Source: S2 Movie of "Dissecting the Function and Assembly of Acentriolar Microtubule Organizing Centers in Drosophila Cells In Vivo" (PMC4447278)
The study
The authors film and stain brain cells of third-instar Drosophila larvae carrying mutations in centriole and centrosome genes, to ask how microtubule organizing centers without centrioles assemble and what they do in cell division.

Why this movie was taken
It belongs to a live comparison of spindle assembly timing in wild-type, Sas-4 and asl neuroblasts. The cell filmed is an asl mutant neuroblast in a semi-squashed brain; asl encodes a centriole duplication protein, and asl mutant cells at this stage lack centrioles. Green is Jupiter-mCherry, a microtubule marker. Red is GFP-PACT, a centriole marker that also concentrates in interphase nuclei. Single merged panel, spinning-disk confocal; neighbouring cells are also visible. The printed clock is in seconds relative to nuclear envelope breakdown (time 0, assessed as the time when nuclear and cytoplasmic GFP-PACT levels were comparable) and runs from -840 to 940 s; 90 frames, so about 20 s apart by calculation. No scale bar is visible.

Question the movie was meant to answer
How are microtubules arranged over time in a dividing asl mutant neuroblast, and how long do the stages of mitosis take?

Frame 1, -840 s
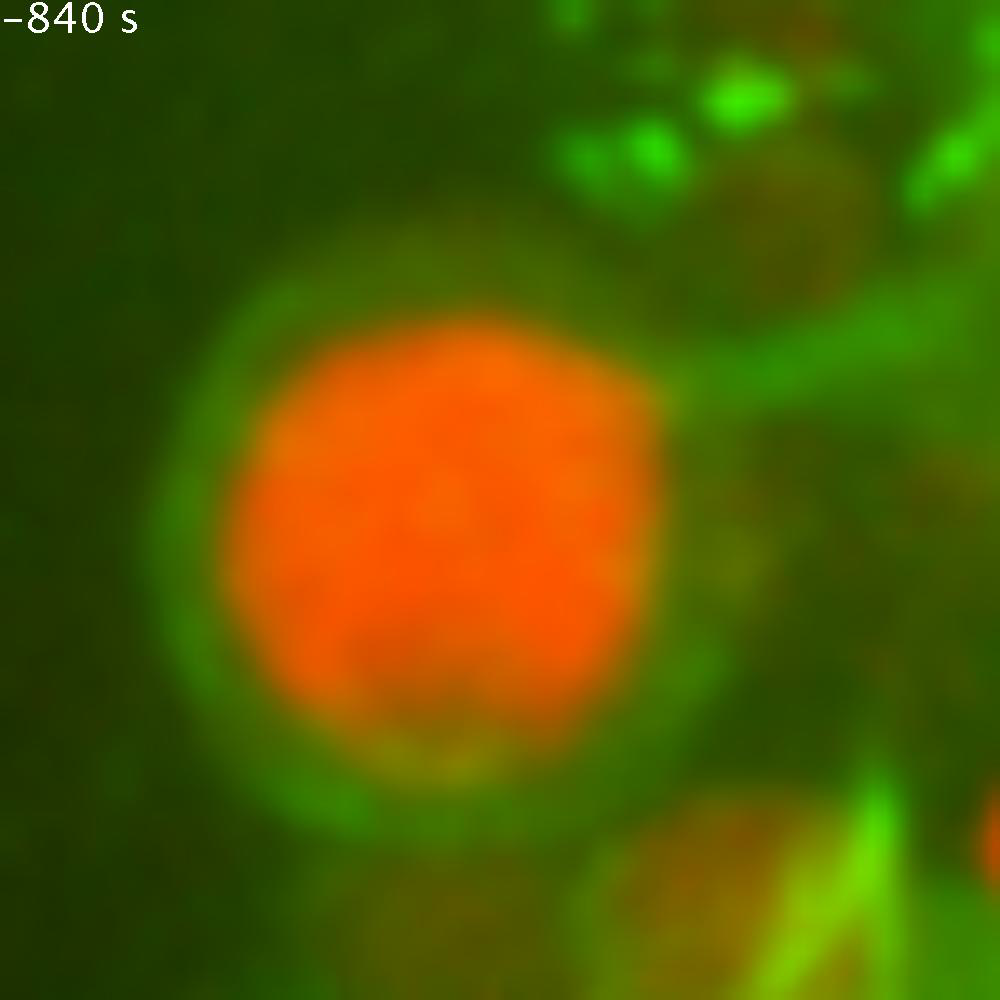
The large cell is a larval brain neuroblast, a stem cell that normally divides asymmetrically to renew itself and bud off a small ganglion mother cell. In wild-type neuroblasts, a centrosome stays active through interphase, anchors a microtubule aster at the apical cortex, and is joined by a second as the cell enters mitosis. The two then set the spindle poles. This asl mutant lacks centrioles, so its spindle must come from other sources, such as chromatin, microtubule-dependent amplification or acentriolar organizing centers. The movie tests how that happens and how long it takes.

At -840 s the cell is still before nuclear envelope breakdown, in interphase or perhaps very early prophase. GFP-PACT fills the big nucleus and is scarce in the cytoplasm, so the envelope is still a working barrier. A paler notch at one side of the nucleus may be the nucleolus or a dent in the envelope. Jupiter marks only a faint, diffuse rim of microtubules in the thin cytoplasm. No aster or GFP-PACT spot is visible, as expected without centrioles, though a single focal plane could miss one. Neighbouring cells contain brighter microtubule bundles, so Jupiter can report dense arrays here; the neuroblast simply has not built one.

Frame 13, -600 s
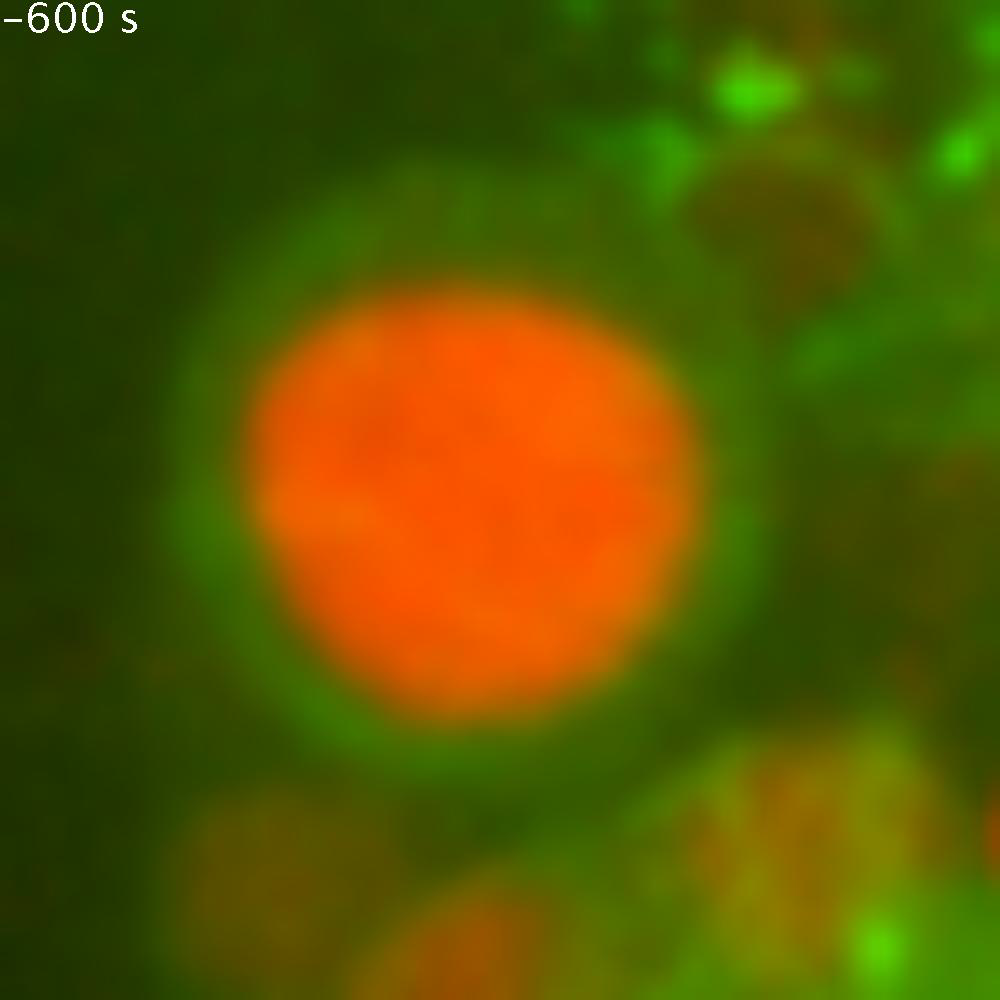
The neuroblast remains before nuclear envelope breakdown, and its envelope still holds GFP-PACT in the nucleus with no visible leak into the cytoplasm. Four minutes pass without an aster or a lasting Jupiter focus forming. The microtubules stay as a diffuse shell between nucleus and cortex, with small bright patches that come and go. In other work, wild-type neuroblasts show a centrosomal aster at this stage, so its absence here fits the loss of centrioles, within the limits of one focal plane.

The pale notch in the nucleus comes and goes: it is absent from about -740 to -680 s, returns at -660 and again at -620 s further round the nuclear edge, and is out of view at -600 s. This fits a persistent nucleolus or envelope dent moving in and out of the plane as the nucleus turns or drifts, and gives no sign of nucleolar breakdown. The nuclear outline also shifts, and the cytoplasmic rim becomes more even. However, neighbouring cells change position and new nuclei enter the plane, so tissue drift or refocusing could explain both. Chromosome condensation cannot be judged without a DNA marker.

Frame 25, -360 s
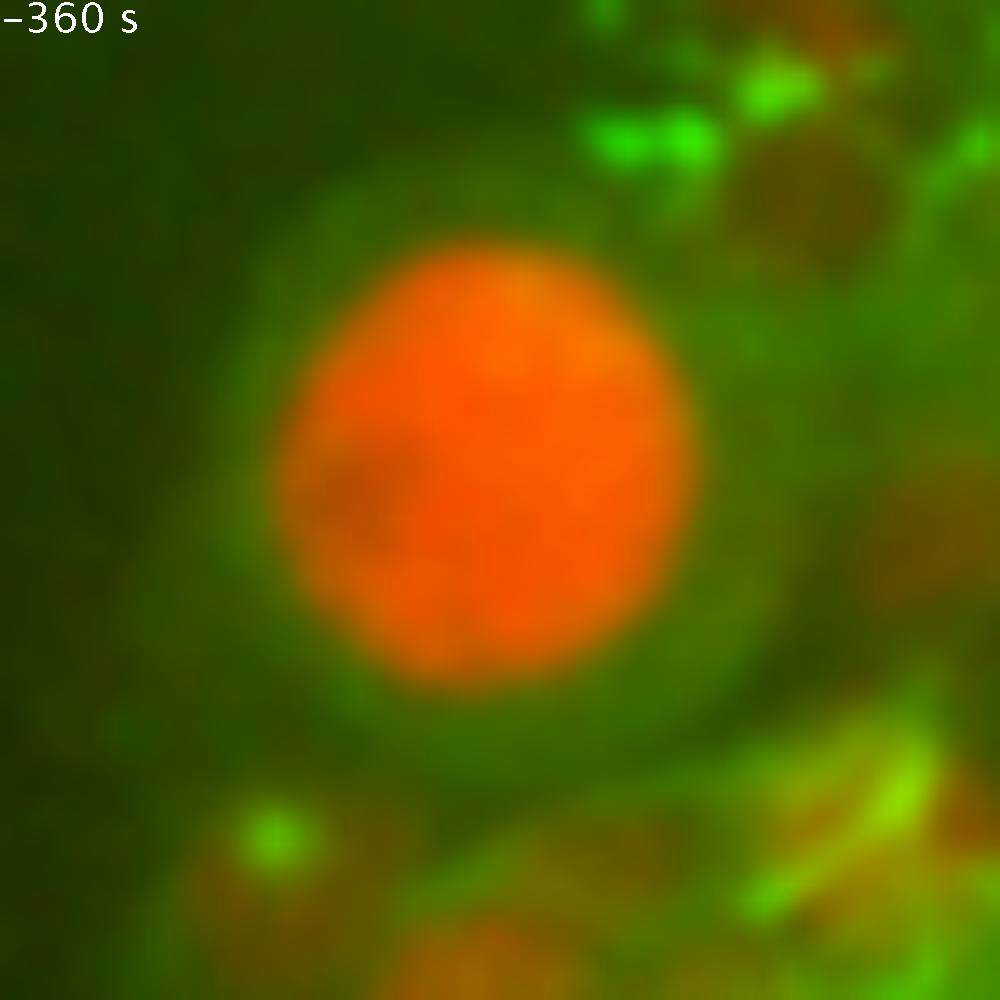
The neuroblast is still before nuclear envelope breakdown, and at -360 s its envelope keeps GFP-PACT concentrated in the nucleus with a sharp boundary. It has not built an aster or a strong Jupiter focus, although a faint patch shows beside the nucleus from about -400 s. Its cytoplasmic microtubules remain diffuse, and the brighter shell seen at the cell edge has become fainter and more even. That could be early remodelling of the interphase array, or simply a change of focal plane.

The GFP-PACT-poor region is out of view from -600 to -500 s, then recurs from -480 s and shifts along one side, staying near the envelope. An intact nucleolus moving in and out of the plane as the nucleus turns or drifts remains the simplest reading, though condensing chromatin could also exclude the marker.

A compact Jupiter spot appears over one small neighbour from about -400 s. It could be a microtubule focus or a passing process, and whether it formed there or moved into the plane is unclear.

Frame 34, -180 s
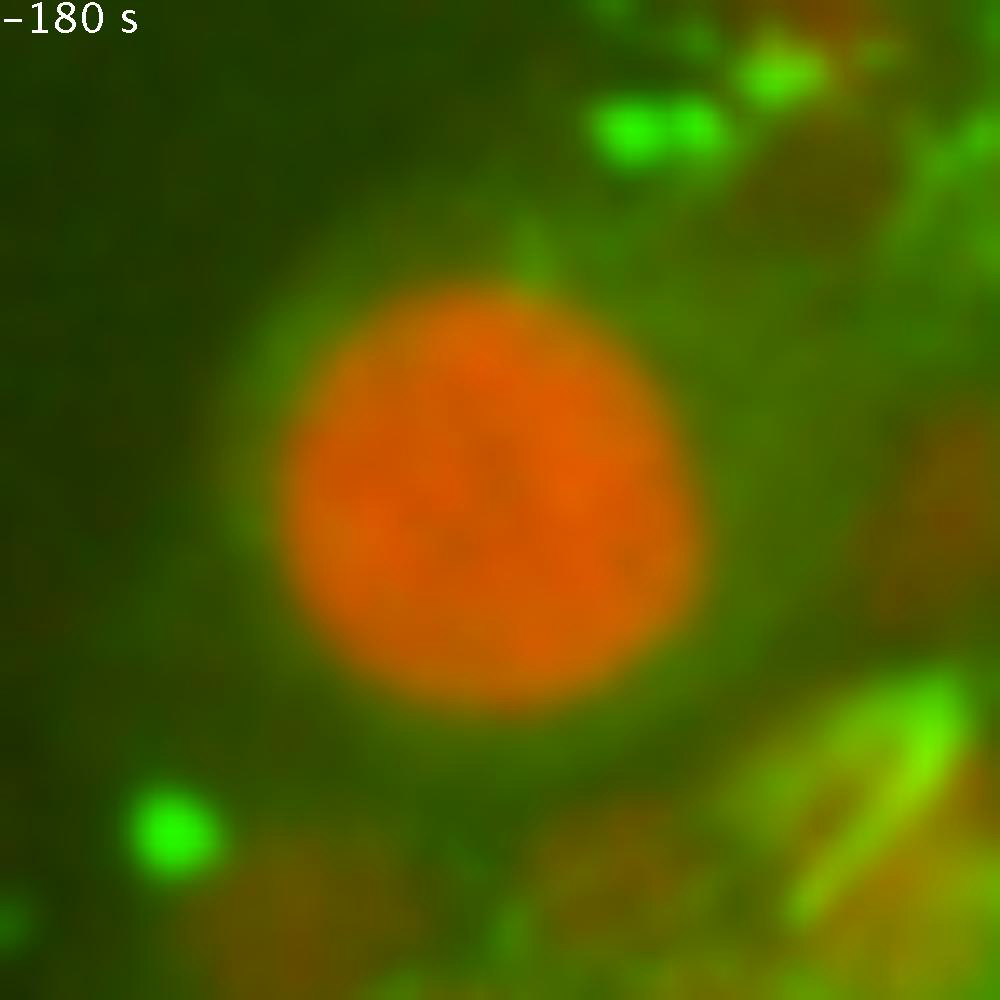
The neuroblast is probably moving through prophase, with its nuclear envelope still closed but its nucleus changing. Nuclear GFP-PACT, near the top of the display range until then, dims steadily from about -340 s, while the nuclear boundary remains clear. Neighbouring nuclei keep their signal, so bleaching is an unlikely cause. This could be early loss of nuclear retention as pores begin to be remodelled, but the cytoplasm shows no obvious gain, and focus drift could contribute. The GFP-PACT-poor region shows weakly at -300 s and is not distinct after about -260 s, so nucleolar disassembly is possible, although it has left the plane before. Any faint nuclear mottling is no stronger at -180 s than earlier, so it gives no evidence of chromosome condensation, which would need a DNA label.

A small Jupiter tuft persists just outside one edge of the nucleus through most of this interval and is most distinct at -200 to -180 s. It may be a minor non-centrosomal microtubule focus or a bundle against the envelope, in this cell or just over it; it has no visible GFP-PACT spot and is far from a wild-type-like aster.

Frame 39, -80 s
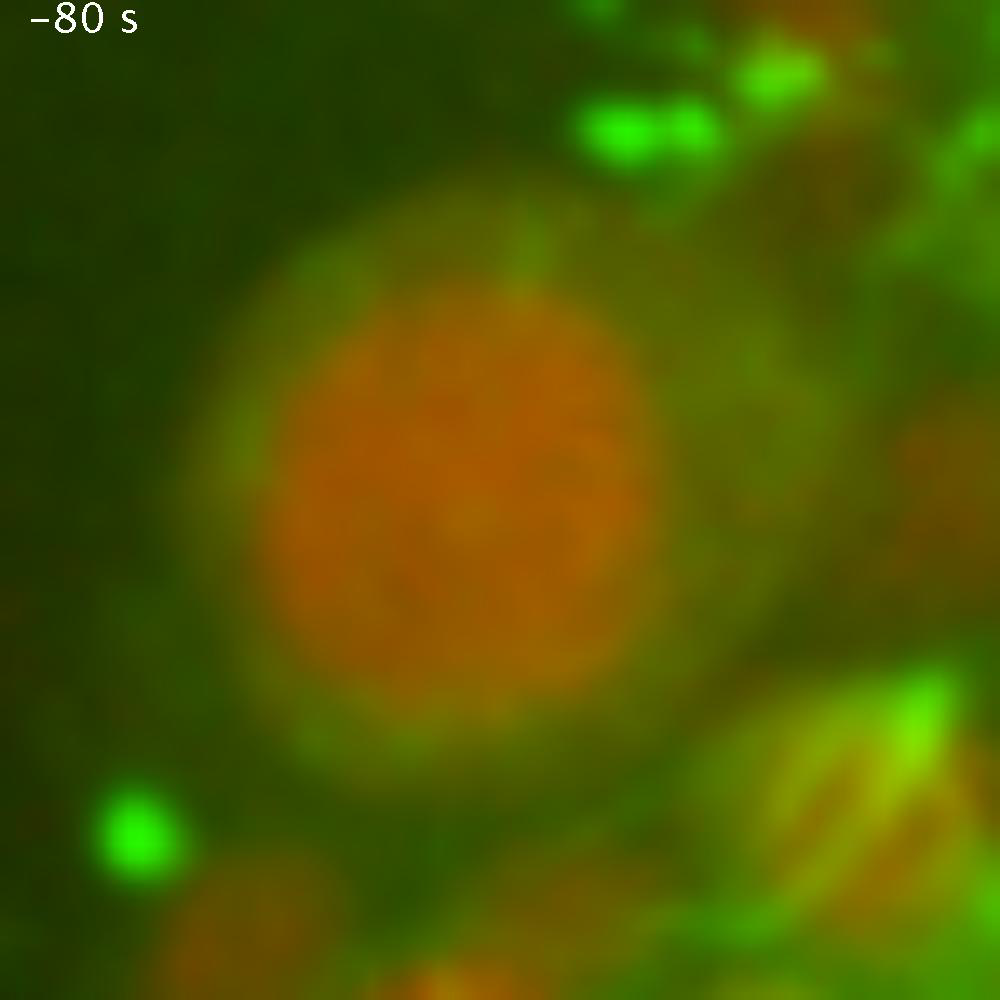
The neuroblast's nuclear envelope is losing its barrier function, so GFP-PACT is now escaping into the cytoplasm. Nuclear signal falls through the interval, fastest after about -140 s, while the cytoplasm gains GFP-PACT all around the nucleus. This matching gain favours leakage over bleaching or focus drift, and strengthens the idea that the earlier dimming was its start. The nucleus still stands out at -80 s, though its edge is softer. That fits gradual loss of pore selectivity, probably through mitotic kinases dismantling pore complexes, with envelope remnants slowing the mixing. No local tear is visible.

The GFP-PACT-filled cytoplasm now reveals a large cell with more cytoplasm on one side of the nucleus than the other, so it is not yet a full mitotic sphere. Its microtubules remain sparse: the Jupiter tuft persists weakly beside the nucleus and other faint patches lie around it, but none grows into an aster. No spindle-like array is visible inside the nucleus. As tubulin and assembly factors gain access to the chromosomes, chromatin-driven nucleation could begin, but this has not yet been seen.

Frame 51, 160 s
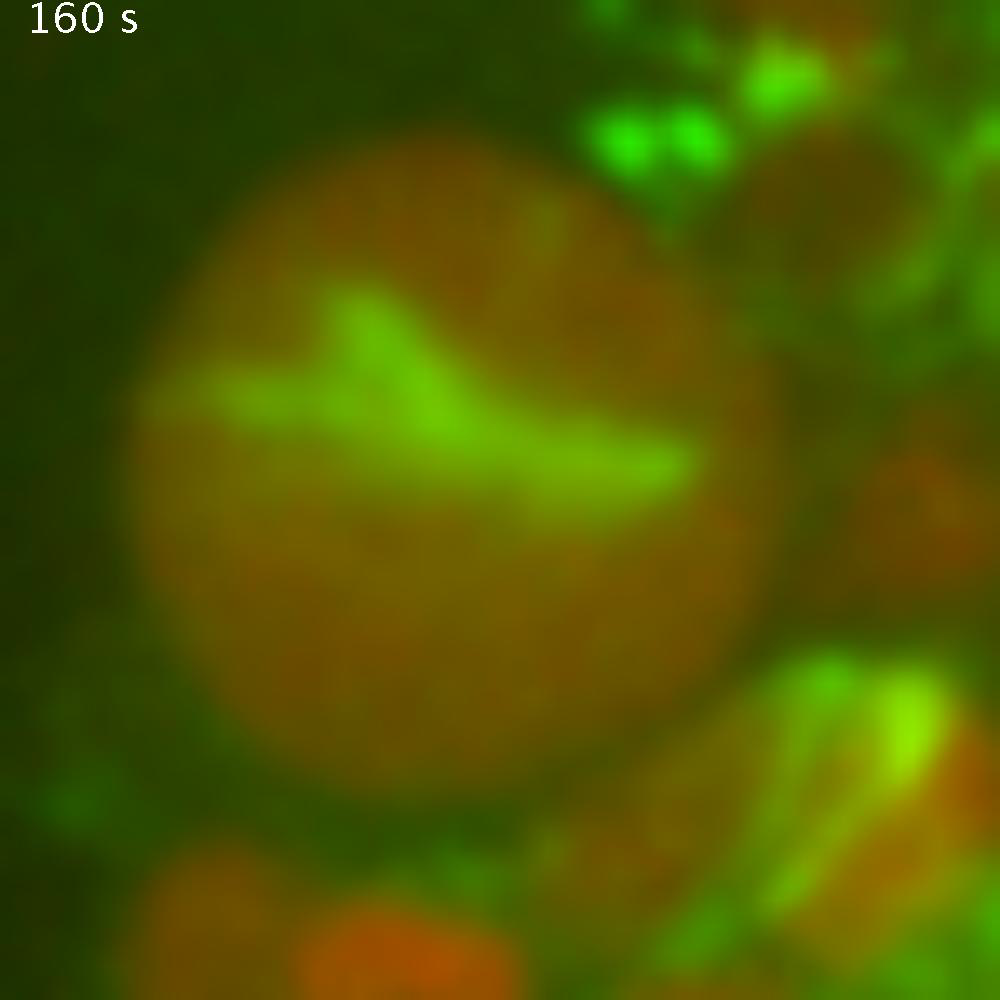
The neuroblast has broken down its nuclear envelope and is building a spindle in and around the former nucleus. GFP-PACT is close to even between nucleus and cytoplasm at 0 s, and no nucleus remains by 80 s. At 20 s the first Jupiter patches gather at the nuclear edge facing the wider cytoplasm. By 40 s patches and strands reach into the former nuclear region, around darker areas that may be chromosomes, and by 60–80 s they are thick bundles. This fits chromatin-driven nucleation (Ran-GTP or the chromosomal passenger complex) amplified by augmin branching; in asl mutant spermatocytes, too, spindle assembly begins with microtubules in the nucleus (PMC4042853). The start at the edge leaves room for cytoplasmic microtubules or foci entering as the envelope opens. The perinuclear tuft lies apart from these first patches and never grows into an aster, so it was probably not the main source.

By 160 s the array is long and bent, forked on one side and converging on the other, with no GFP-PACT spot at its ends. Motors such as Ncd and dynein may be bundling microtubules before the poles are focused. The cell has also withdrawn a side lobe and become nearly spherical by 120 s, as expected of mitotic rounding.

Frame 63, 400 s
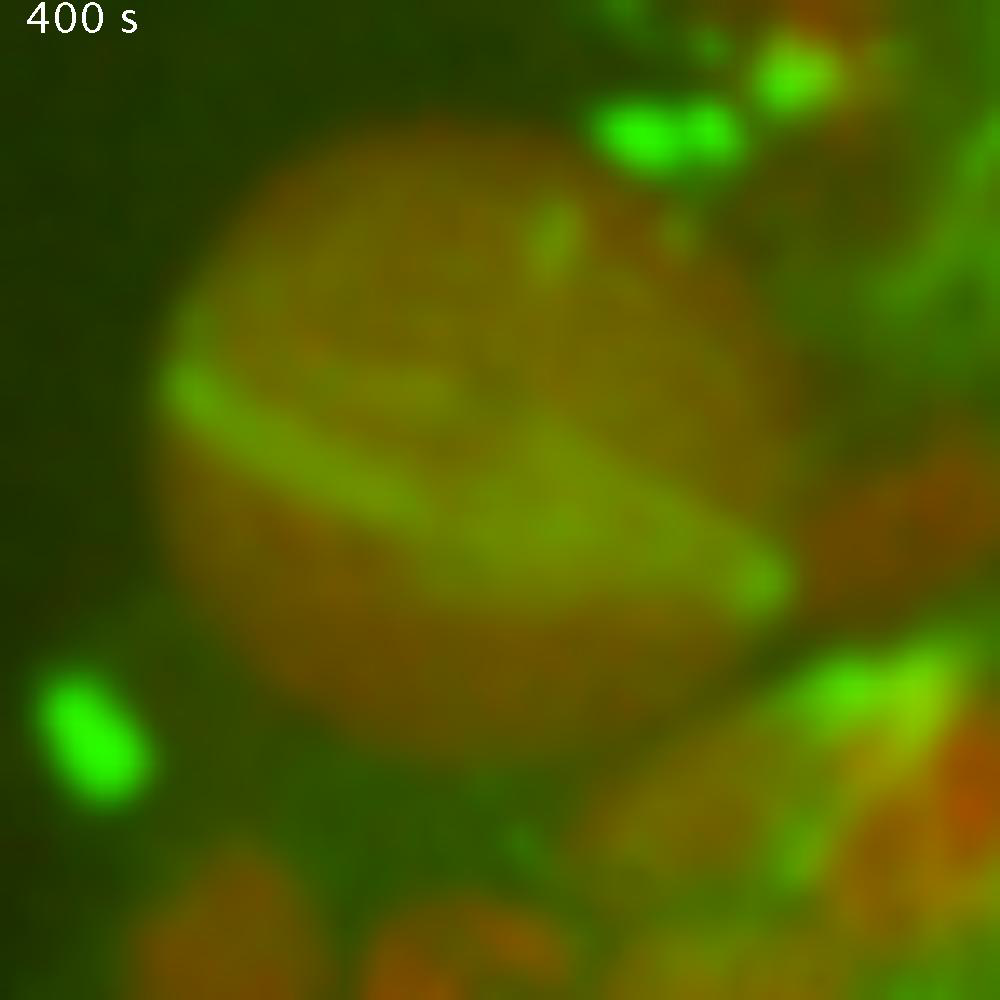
The neuroblast is turning its forked array into a bipolar spindle, but its poles mature unequally. The array lengthens until it spans the cell by 240 s, then opens from one dense bundle into several bowed strands by 280 s. Kinesin-5 sliding and continued microtubule growth probably drive this. Jupiter dims as the array spreads, perhaps because the microtubules are less tightly bundled or leave the plane. The spindle axis also turns by about 15° between 260 and 400 s.

One pole stays narrow. The other spreads against the cortex and splays at 360 s, then narrows to a single bundle in this plane by 400 s. Neither shows a GFP-PACT spot or a clear aster, so Ncd, dynein and Asp could be gathering minus ends without centrioles. A short Jupiter rod near the cortex, away from the spindle, becomes clearer from 280 s. It lies almost where the perinuclear tuft was before envelope breakdown, so it may be the same array, left behind by the spindle, or a neighbour's process crossing the cell.

The cell remains round and unfurrowed, with no recognisable anaphase 400 s after envelope breakdown. The spindle checkpoint may still be waiting for attachments, but the chromosomes are unlabelled.

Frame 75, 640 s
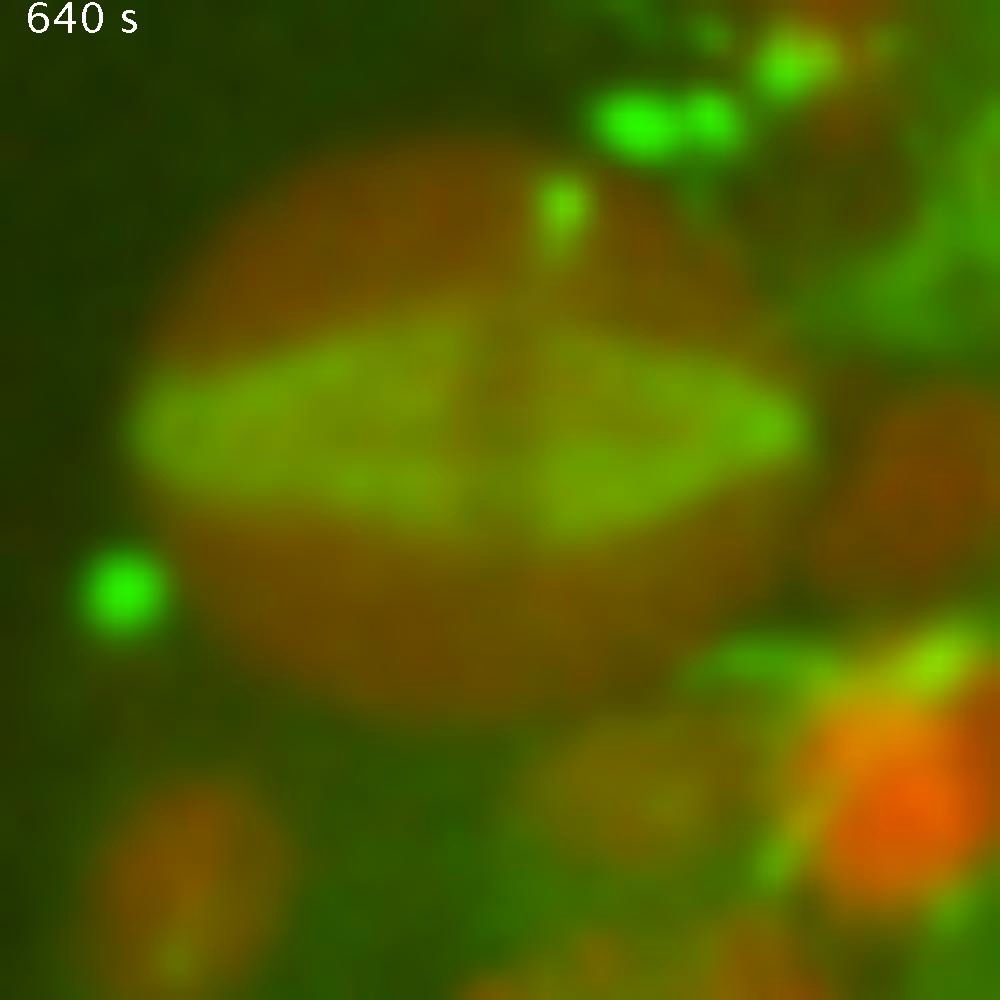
The neuroblast has consolidated its loose strands into a compact bipolar spindle without centrioles. Separate Jupiter bundles persist to about 520 s, then merge into two dense half-spindles by 600 s, probably through augmin-driven amplification and motor crosslinking, though rolling into the focal plane may contribute. A Jupiter-poor band crosses the equator at 600 s, as aligned chromosomes would produce, so the cell has probably reached metaphase. By 640 s the band is plainer but hardly wider, so there is no sign of chromosome separation. The cell has lengthened slightly along the spindle since about 540 s, perhaps stretched by a spindle that reaches both ends or squeezed by neighbours.

The spindle also turns within the cell: its tilt peaks near 480 s and then swings back by about 20°, mostly after 560 s, while the cortical Jupiter rod barely moves. Whole-cell rotation therefore seems unlikely if the rod belongs to this cell; cortical dynein recruited by Pins–Mud may be pulling on the poles, or the cortex may be guiding a spindle that spans the cell. The poles remain unequal, one broad and one tapered, with no aster or GFP-PACT spot. The rod brightens to about 580 s and stays unincorporated.

